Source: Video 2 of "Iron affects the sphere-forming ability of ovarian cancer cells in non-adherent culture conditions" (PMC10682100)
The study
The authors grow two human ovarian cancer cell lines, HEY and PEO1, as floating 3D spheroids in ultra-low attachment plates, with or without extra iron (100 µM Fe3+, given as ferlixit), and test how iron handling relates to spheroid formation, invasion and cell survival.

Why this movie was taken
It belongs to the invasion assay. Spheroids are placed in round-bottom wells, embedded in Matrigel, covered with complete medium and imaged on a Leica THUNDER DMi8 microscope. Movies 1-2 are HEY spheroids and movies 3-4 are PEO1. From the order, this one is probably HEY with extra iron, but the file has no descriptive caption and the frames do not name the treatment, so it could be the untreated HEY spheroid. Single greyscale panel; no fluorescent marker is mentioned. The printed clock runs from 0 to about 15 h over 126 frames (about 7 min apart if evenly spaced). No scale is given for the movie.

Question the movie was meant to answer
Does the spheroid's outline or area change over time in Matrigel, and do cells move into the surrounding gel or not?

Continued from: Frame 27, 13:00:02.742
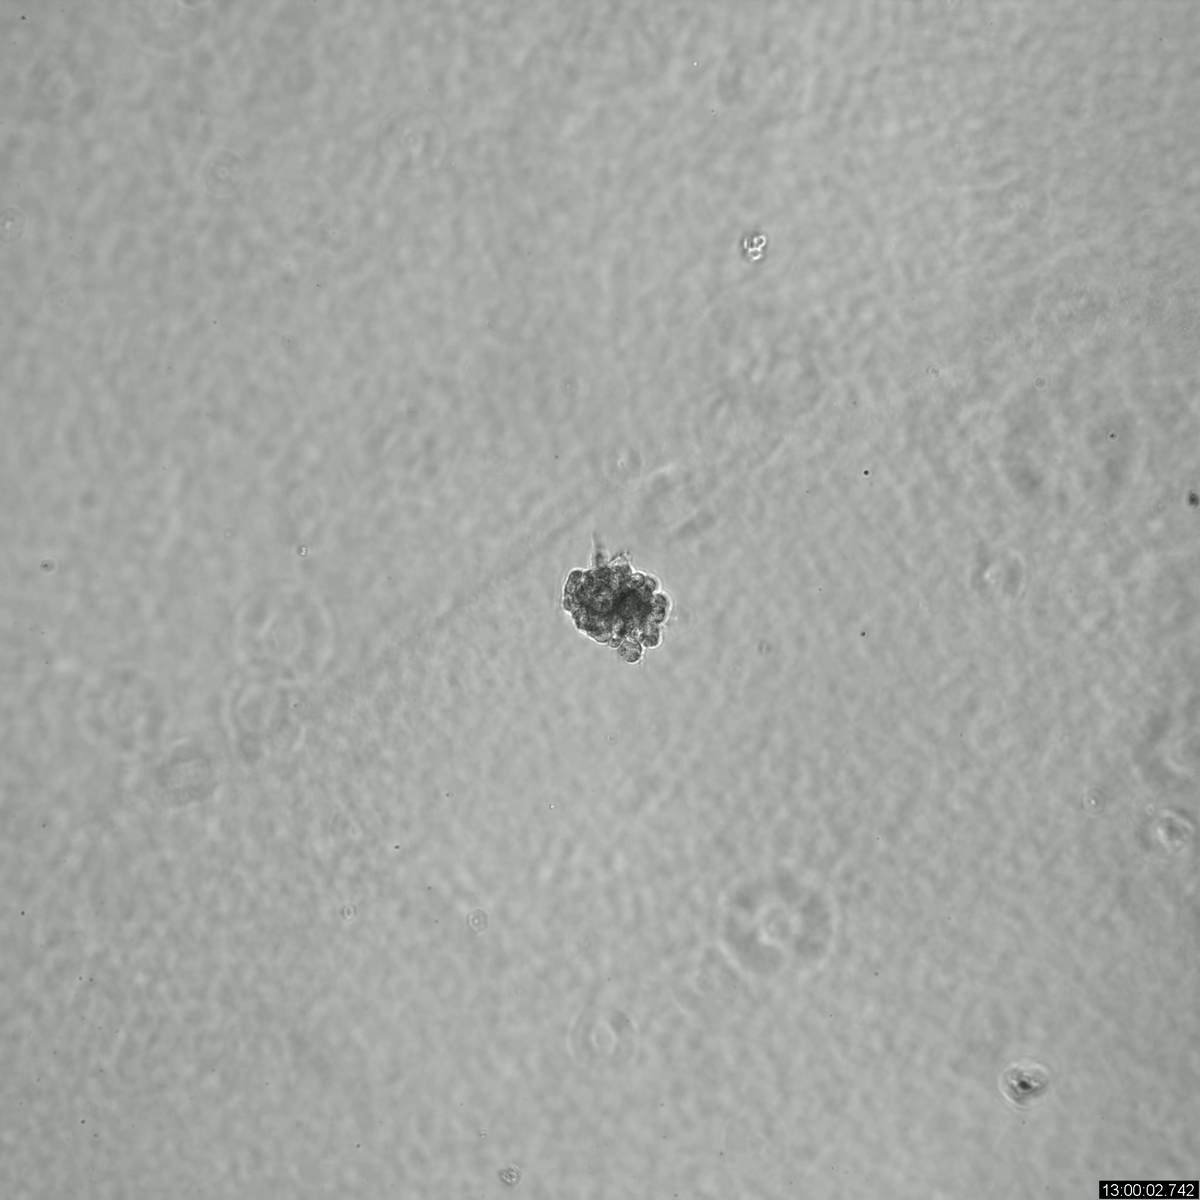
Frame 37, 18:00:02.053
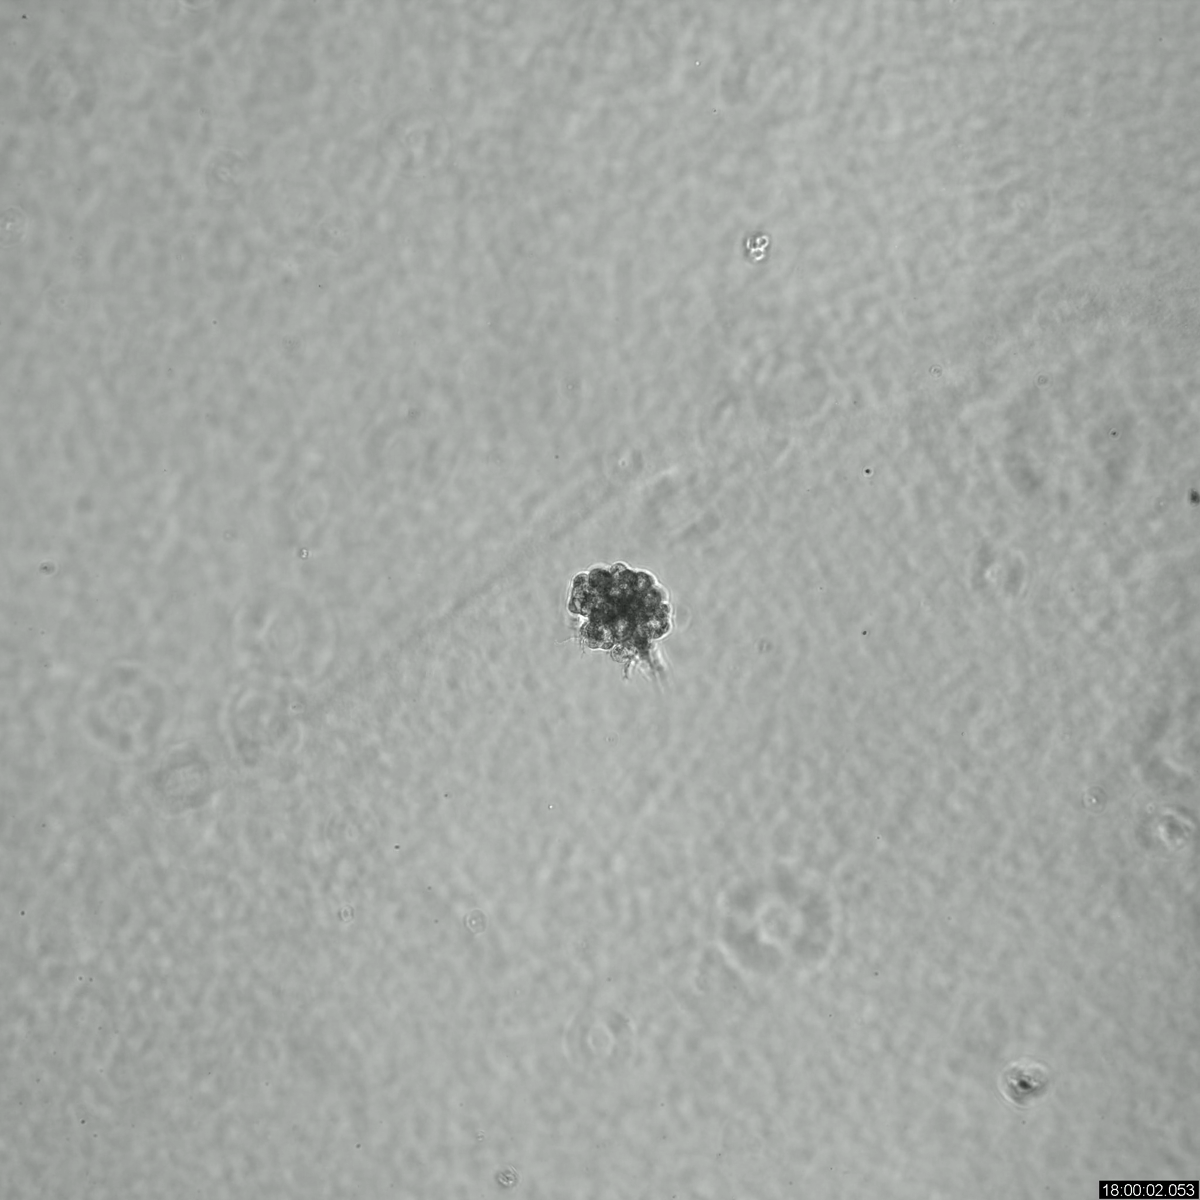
The HEY cluster has given up its push on one side and is now building a more sustained one on the opposite side. At 13.5 h the thickened spike had become a dark, rounded body bulging from the rim, and by 14 h that body was sinking back among its neighbours. A cell body therefore probably did move into its base, but it did not leave; the wedge-shaped neighbour has also merged into a smoother row.

Around the old lobe, fine processes appear by 14.5 h and form a fan by 16 to 16.5 h. By 18 h a dark, tapered column there extends about two cell widths into the Matrigel, beside shorter, forked processes. Protrusions have persisted in this region for about 3.5 h, suggesting better integrin grip, with cytoplasm or part of a cell body probably following. Local matrix softening is possible but not shown.

The lobe's pale cell now stands out less, while the main body keeps about the same footprint and proportions as at 13 h, so rounding has largely stopped. A thin, curved process, present since about 17.5 h, also projects from a neighbouring stretch of rim. No cell has visibly detached.

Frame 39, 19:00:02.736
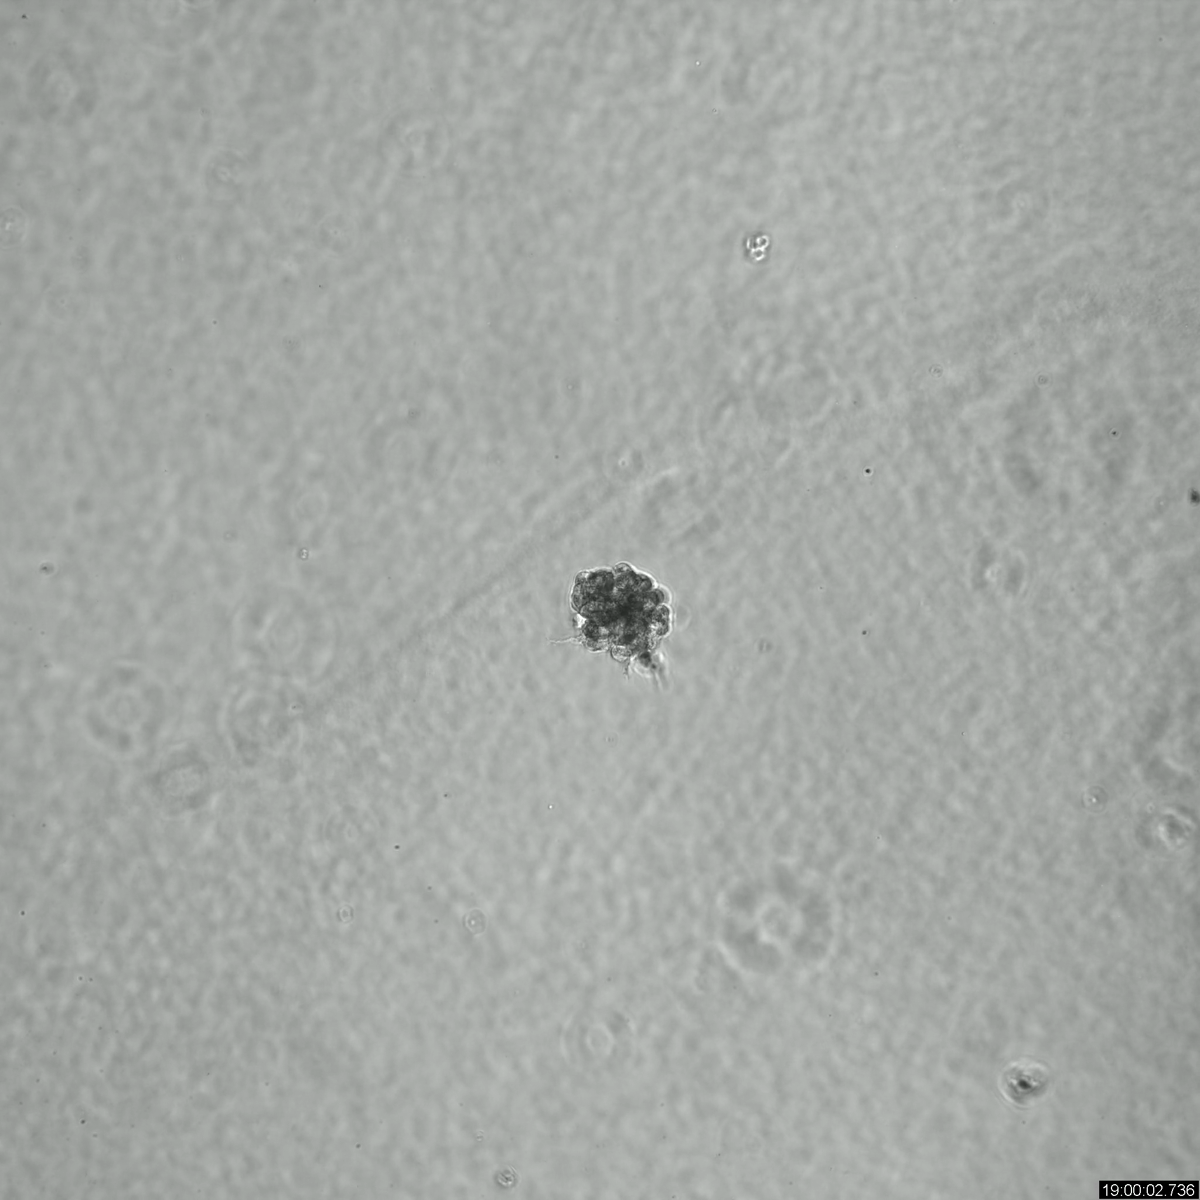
A HEY cell body now seems to be following its leading process into the Matrigel, the furthest any cell has committed so far. The tapered column was darker and thicker at 18.5 h. By 19 h its base holds a rounded, bright-edged body with dark spots, joined to the cluster by a narrow region, while thinner processes still point outward beyond it. Their reach has hardly changed, so the mass has probably moved up behind an anchored front, pulled by integrin grip and squeezed forward by actomyosin contraction at the rear. The body lies partly out of focus, so the cell could instead have rounded up or begun to bleb under stress; the dark spots alone do not show death.

The neighbouring forked processes have thinned to one short, beaded strand. On the adjacent rim, the curved process has straightened and lengthened to about one and a half cell widths, perhaps under tension from a new attachment, but no cell body follows it. No cell has clearly detached.

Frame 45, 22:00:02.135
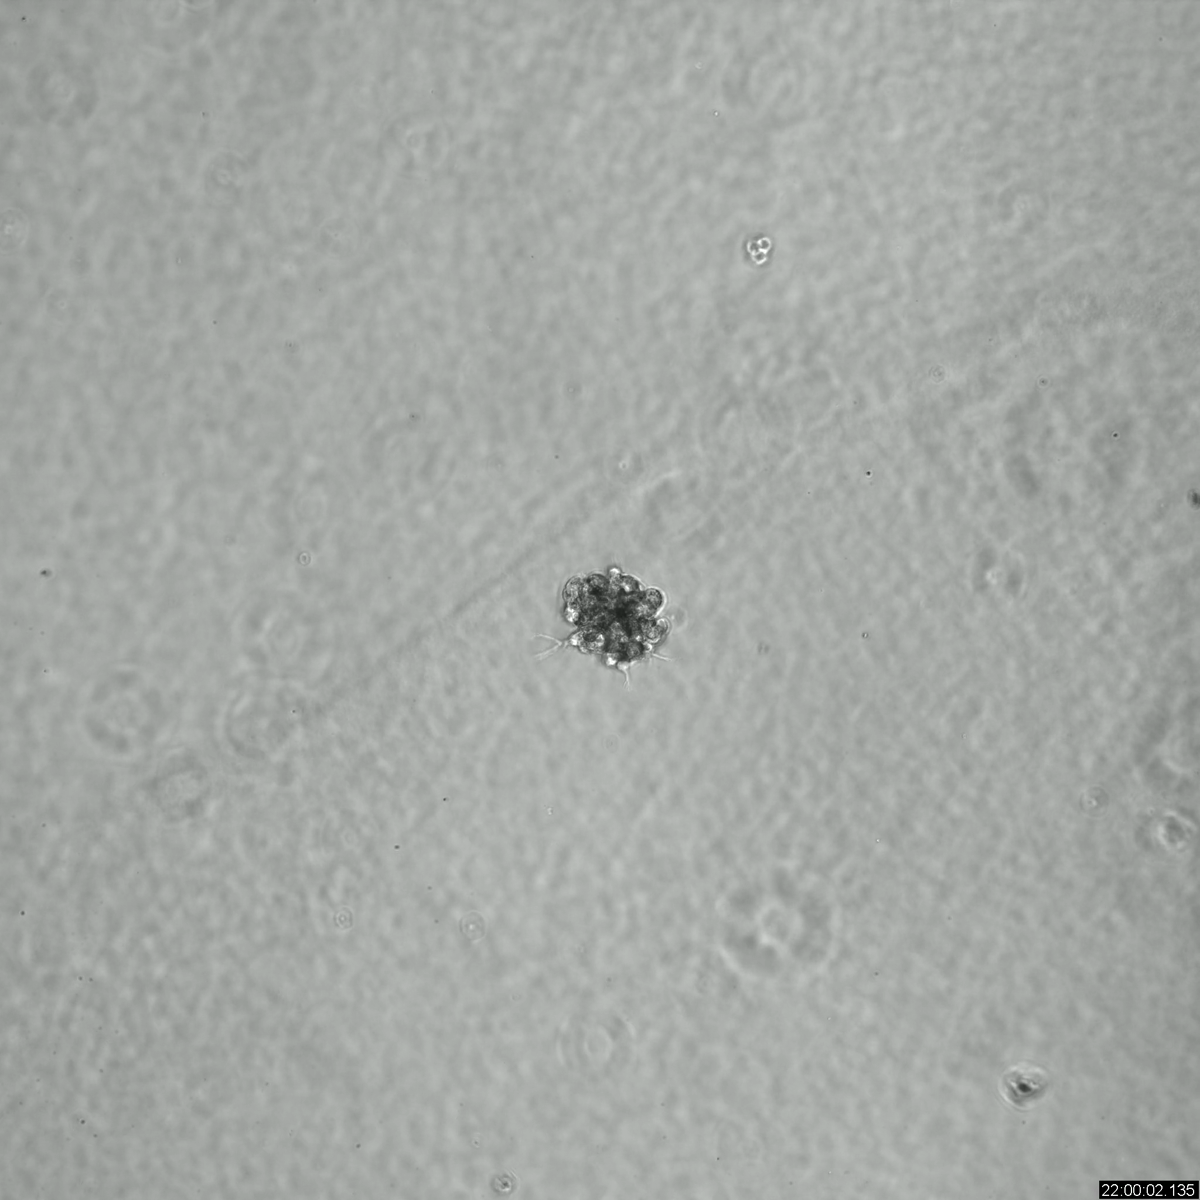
The HEY cluster has taken back its most committed cell and now probes through thin, branching processes. From 19.5 to 20.5 h the rounded body on the old lobe's side moved closer to the rim, and by 21 h it had merged with it. Cell-cell adhesion and contractile tension probably outpulled its grip on the matrix, so the earlier reading of an anchored front drawing a cell forward now looks doubtful.

The straightened process on the adjacent rim has been visible throughout, about 4.5 h in all. Its tip began to fork at about 19.5 to 20 h, and by 22 h it forms a long Y whose base tapers out of the cluster. This suggests steadier integrin adhesion and traction on its parent cell, though no cell body has followed. A second process nearby, first seen at 21 h, has a swollen base and forked tip, and a third is slender.

Rim cells also bulge more separately, with small bright knobs that could be contractile blebs or focus effects. The cluster's overall footprint has not grown, so this is a rougher surface rather than a loosening of the whole mass. No cell has visibly escaped.

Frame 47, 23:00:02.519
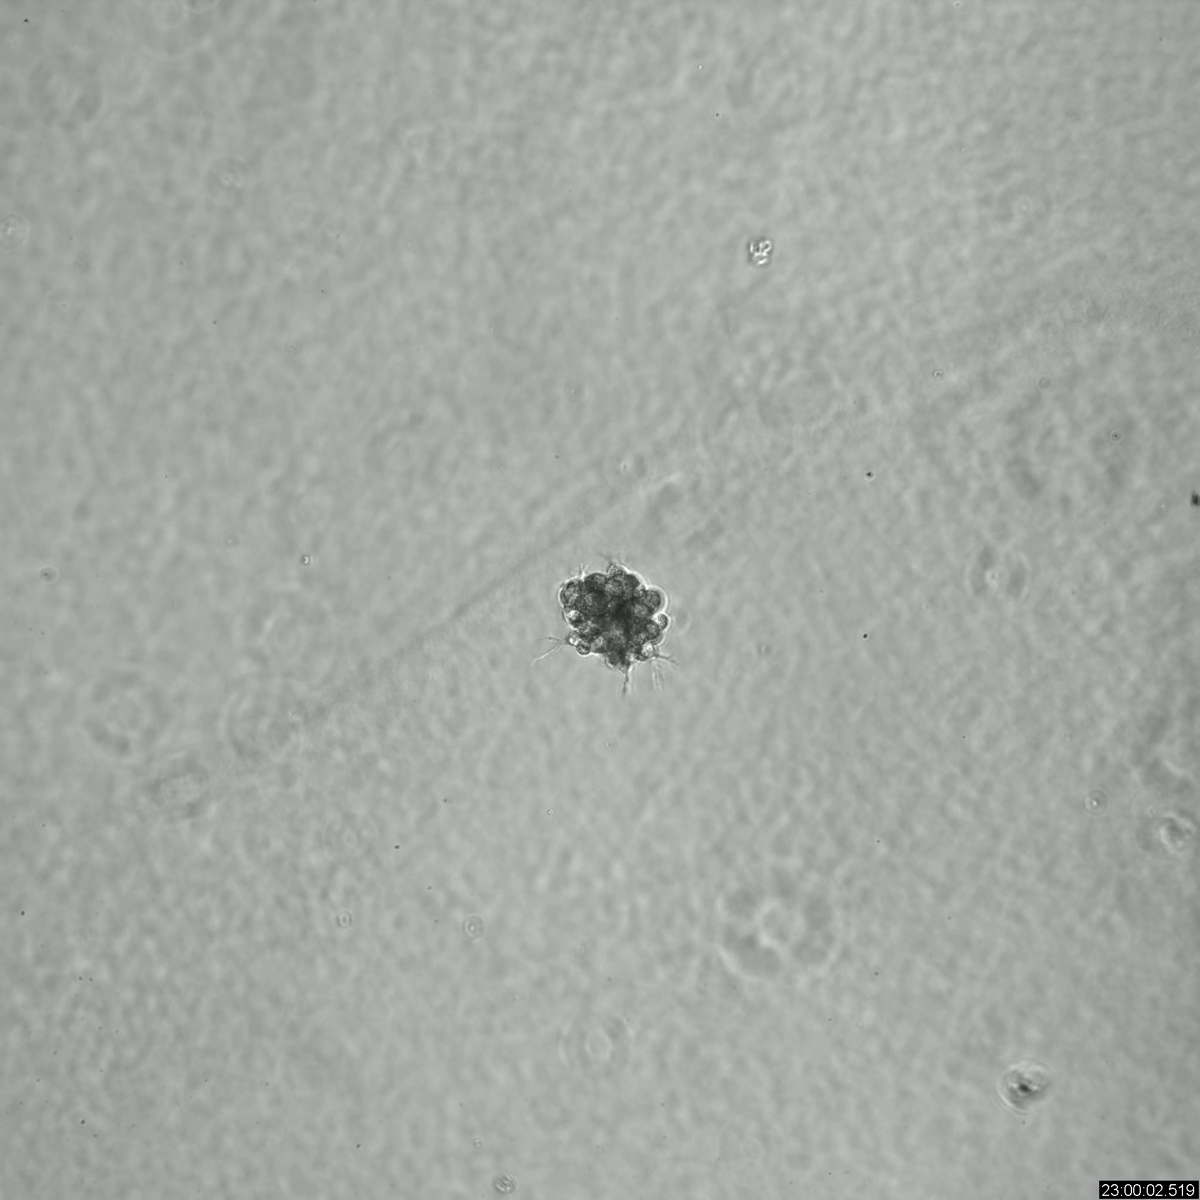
The HEY cluster is now probing the Matrigel from more of its rim, while its cell bodies stay put. The process that had a swollen base and forked tip was longer by 22.5 h and, by 23 h, reaches well over a cell width as a straighter, darker strand with a narrower base. Its cytoplasm may have flowed outward, though no cell body has followed. Two parallel processes now stand beside it, and the slender one nearby has a forked tip. Short branched processes also appear on the opposite side, where little probing was seen at 22 h. Actin polymerisation probably drives this spread, but focus has changed and may exaggerate the number.

The long Y has now persisted for about 5 h. Its fork has barely moved while its tips changed, consistent with an anchored stalk and exploring ends, yet traction has not drawn its cell out. The bright knob opposite has given way to a rounded cell outline, so bleb or focus effect remains unresolved. No cell has visibly escaped.

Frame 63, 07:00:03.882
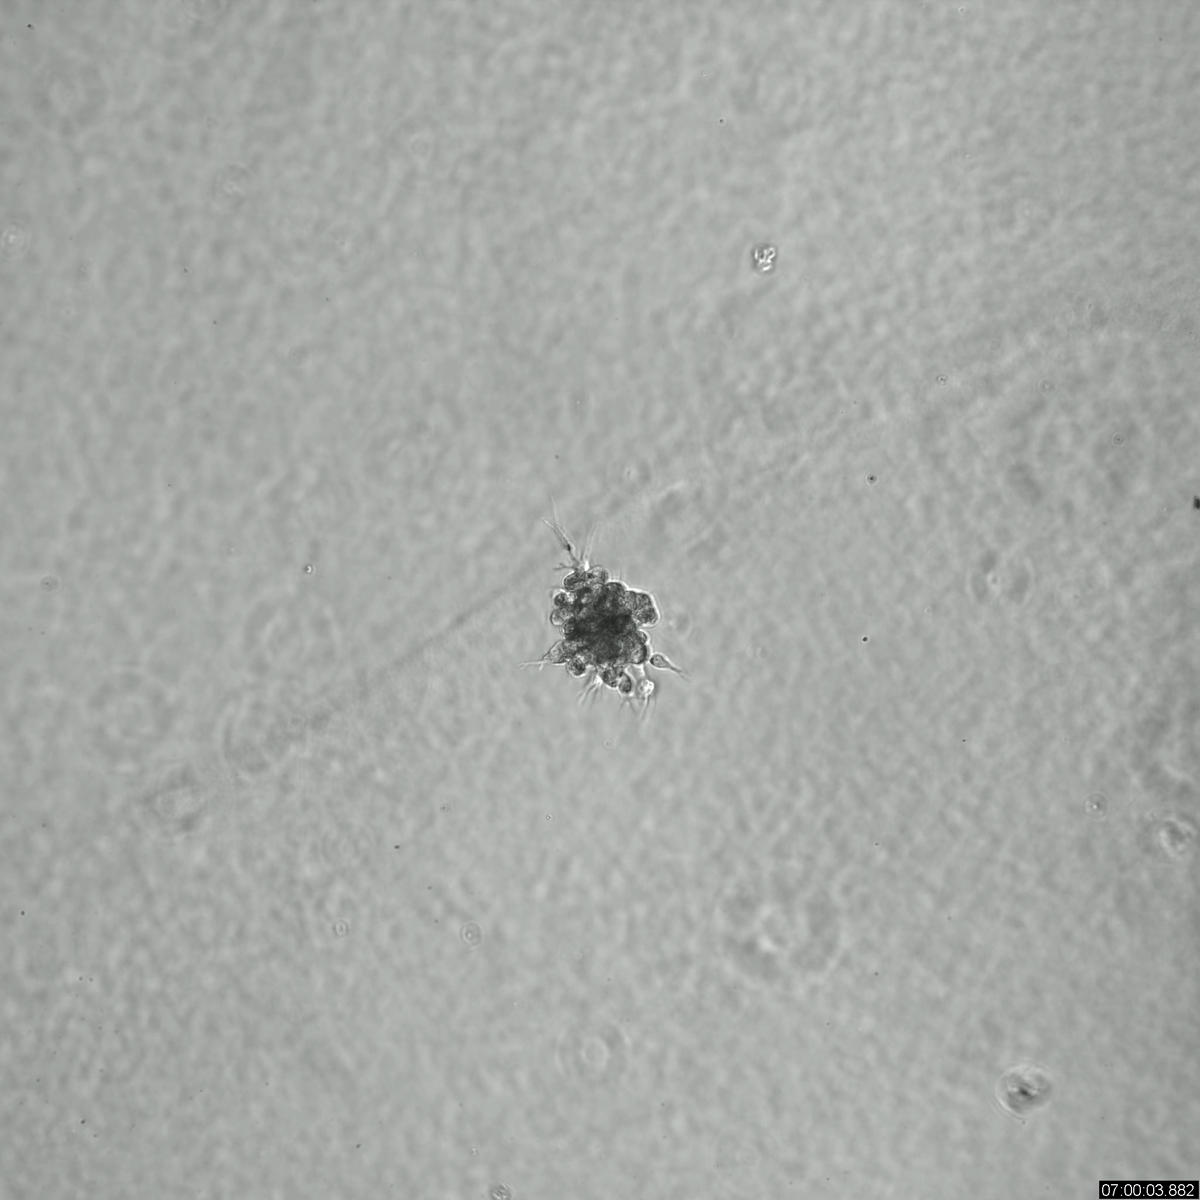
The HEY cluster has moved from probing to early invasion. The clock has passed midnight, so this is about 31 h after the start, and the 15 h end reading is probably also a wrapped clock.

At the old lobe's side, a pale, spindle-shaped body appeared among the parallel processes by 25.5 h and stood clear of the rim by 27 h. By 31 h it has rounded and brightened, still tethered by a pale strand. This could be retraction, stress or mitotic rounding. Nearby, a forked process long since 28 h received a cell body at 30 to 30.5 h, now a teardrop across a thin gap from the cluster: the best candidate for detachment, though an out-of-focus link is possible.

The long Y did not hold: it lost one arm by 26 h and was a stub by 26.5 to 27.5 h. A new forked process grew there from about 28.5 h, and its parent cell is now a wedge, so renewed traction is probably stretching it. On the opposite side, long processes present since about 24.5 h became a branched column by 26.5 h, one now carrying a dark swelling.

The projected footprint is about a third larger than at 23 h. Matrix digestion need not be involved: HEY cells crossed Matrigel with metalloproteases blocked (PMC2519089). The dense core remains intact.

